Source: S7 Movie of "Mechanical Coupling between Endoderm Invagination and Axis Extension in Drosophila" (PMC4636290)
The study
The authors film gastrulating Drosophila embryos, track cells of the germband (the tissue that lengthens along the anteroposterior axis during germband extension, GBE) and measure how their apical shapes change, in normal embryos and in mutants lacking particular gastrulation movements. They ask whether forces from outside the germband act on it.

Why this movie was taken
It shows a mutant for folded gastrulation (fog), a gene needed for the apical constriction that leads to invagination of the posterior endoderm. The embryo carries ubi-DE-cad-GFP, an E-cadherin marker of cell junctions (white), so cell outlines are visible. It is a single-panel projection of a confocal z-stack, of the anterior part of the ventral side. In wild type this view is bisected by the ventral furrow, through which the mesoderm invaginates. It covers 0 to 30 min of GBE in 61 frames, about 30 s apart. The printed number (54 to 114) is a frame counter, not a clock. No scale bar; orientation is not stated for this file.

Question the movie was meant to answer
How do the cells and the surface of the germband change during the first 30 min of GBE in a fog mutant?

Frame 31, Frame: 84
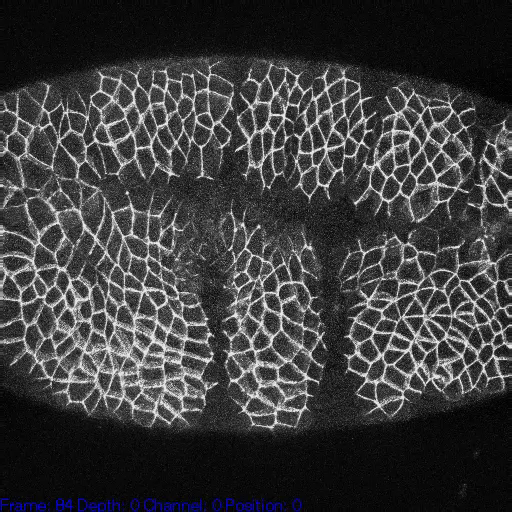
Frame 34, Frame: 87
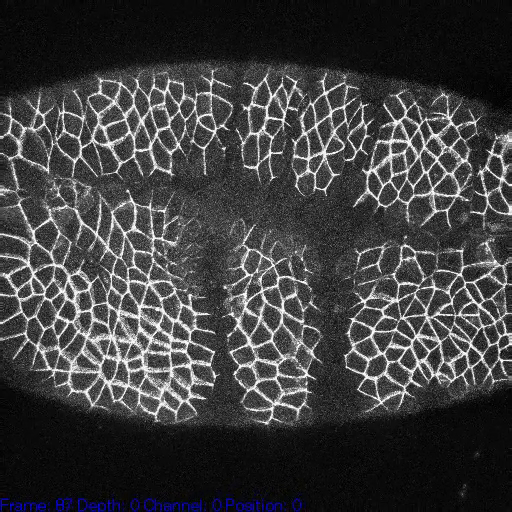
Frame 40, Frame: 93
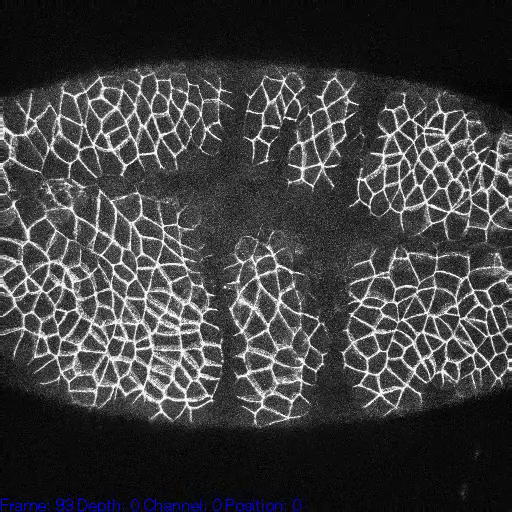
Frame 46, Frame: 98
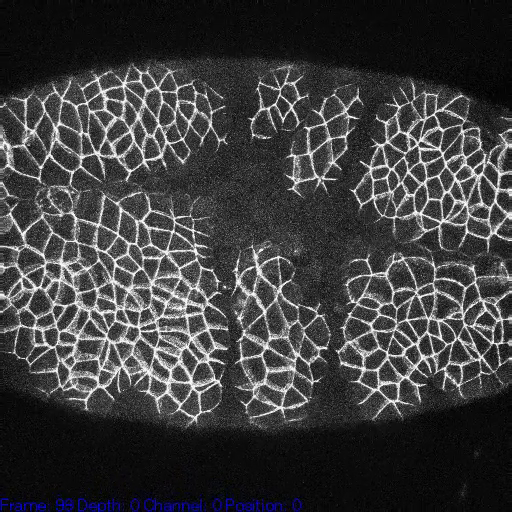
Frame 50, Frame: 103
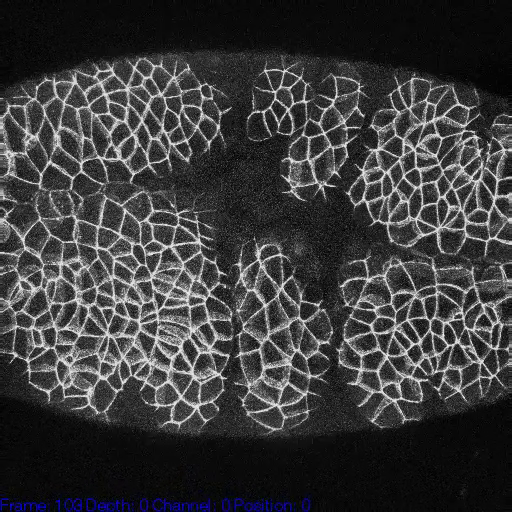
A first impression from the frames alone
The small cell at the centre of the rosette-like fan appears to lose its apex, leaving a lasting star-shaped vertex. Frames show wedge-shaped cells arranged around one small cell from about frame 31. The central outline gets smaller through frames 42-47, and by about frames 50-52 many junctions appear to meet at one point. The fan then persists to frame 61 without opening along the axis. Intercalation rosettes normally resolve by growing new axial contacts, so the lack of resolution is unusual. Inference: the central cell may be ingressing, constricting apically or being squeezed out of a crowded sheet, which would relieve excess tissue by a route other than folding. The cell was not tracked in every frame, and the fan sits near the curved margin.

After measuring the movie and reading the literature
The "vanishing" cell stays; its neighbours meet beside it
In one fog mutant fly embryo, the small cell that seemed to vanish from the surface keeps its area to the end of the movie; the star-shaped point forms next to it, where the corners of about six neighbouring cells, including this one, run together as in a rosette.

What could not be tested comes first: only one projected E-cadherin movie of one fog embryo exists, with no single planes, myosin or death marker. The conclusion is therefore about cell apices in one fan.

The claim is that a small cell at the middle of a fan loses its apex and leaves a lasting star-shaped vertex. The fan and star are real. The cell loss is not: 1 of 1 named central cell is retained, and 6 of 6 cells measured at the star are present at the last frame.

The central cell can be followed by eye in consecutive frames. Its apical area stays at 278-374 px2 in frames 31-61, apart from one segmentation merge at frame 58. It does not fall in frames 42-47 (293-338) or at 50-52 (351, 328, 350). A second method agrees from frame 37 on. Artificial shrinkage of the same cell was measured down to about 30 px2. It does end about 20% below its peak, and two neighbours lose about 30-45% of their area for a while, but none is lost.

The star forms beside this cell, at its lower-left corner. Five of the six cells, including the supposedly lost one, converge gradually: the circle touching all five shrinks from 6.5 px at frame 37 to 2.2 px at frame 50. This is the geometry of a rosette, in which vertices merge and no cell leaves. A brightness and apparent depth change at frames 49-51 may have helped the misreading (inference).

The lack of resolution is also weaker than stated. The point is tight for about frames 48-58, or 5 min, and starts to separate at 59-61, when the movie ends. Published work describes such vertices as normal in this tissue and cites persistence of 15-40 min; rosette centres may be several close three-cell vertices. A simple count found more five-cell clusters in the wild-type movie (21-23 at frames 50-58) than in this block (4-6), with 0-3 in Kr and Kr; tsl. Image quality and region differ, so this shows only that they are not special to fog.

The source paper says fog germbands keep intercalating while they fold. It does not discuss this event in the passages, S5 Fig, Fig 5 or supplement text examined.

The driving force is untested: active contraction and passive convergence beside the notch cannot be told apart. The finding should be closed as a misreading of one ordinary rosette.

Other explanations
1) Ingression, extrusion or apical constriction of the central cell. For: fan of wedges. Against: A stays near 300-350 px2 during and after the claimed loss. About 2%.
2) Loss of another, very small cell at the star. Against: vertices merge in consecutive frames and no shrinking outline is seen there; 6 of 6 measured cells survive. Not excluded below about 3 px. About 3%.
3) Depth or display change. For: real change at frames 49-51. Against it as the cause: convergence starts by frame 37 and is within 2.8 px at frame 48. It may have made the star look sudden.
4) Passive convergence by compression from the fold or notch. For: the notch opens beside it at about frame 40, and 106 and B lose area partly. Cannot be separated without myosin or tension data. About 15%.
5) Rosette stalled by the missing posterior pull. Tight only at about frames 48-58 (5 min), with separation starting at 59-61. One event; about 5%.

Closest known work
Nearest: PMC4775222 (opened, passages). Germband AP interfaces contract into multicellular vertices that resolve into new contacts; with cytochalasin D 32 of 47 vertices persisted at least 10 min, up to 40 min. Same: multicellular vertices in GBE. Differs: drug or ablation, not fog. Nothing is left as new here apart from one rosette being seen in a fog embryo, which the source paper's statement that intercalation continues already leads one to expect.
PMC11500814 (opened, passages): model; cites vertices of four or more cells persisting 15-40 min in Drosophila axis elongation. Differs: theory.
PMC6894751 (opened, passages): rosettes form when contiguous DV-oriented junctions shorten; their centres may be several close tricellular vertices. Differs: sdk mutant.
PMC12527948 and PMC12527943 (opened, passages): buckling without the cephalic furrow. Differs: other mutants; no matching cell loss in passages read.
PMC12185762 (abstract in search only): crowding relieved by extrusion or macropinocytosis.

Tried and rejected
First overlap tracker: oversegmented cell A in several frames before 44; early areas dropped. Marker-propagation labels for A before frame 37: wrong, dropped. First set of seven rosette labels included 103, later shown to be about 50 px away, and gave a meaningless radius of about 27 px; replaced. My earlier by-eye figure of seven or eight junctions is narrowed to the six cells measured within 7 px. Vertex order at 2.7 px on A's border gave only 3-4, so vertex counts are conservative. Cross-genotype counts differ in sharpness, field and depth and show only that such vertices occur elsewhere.

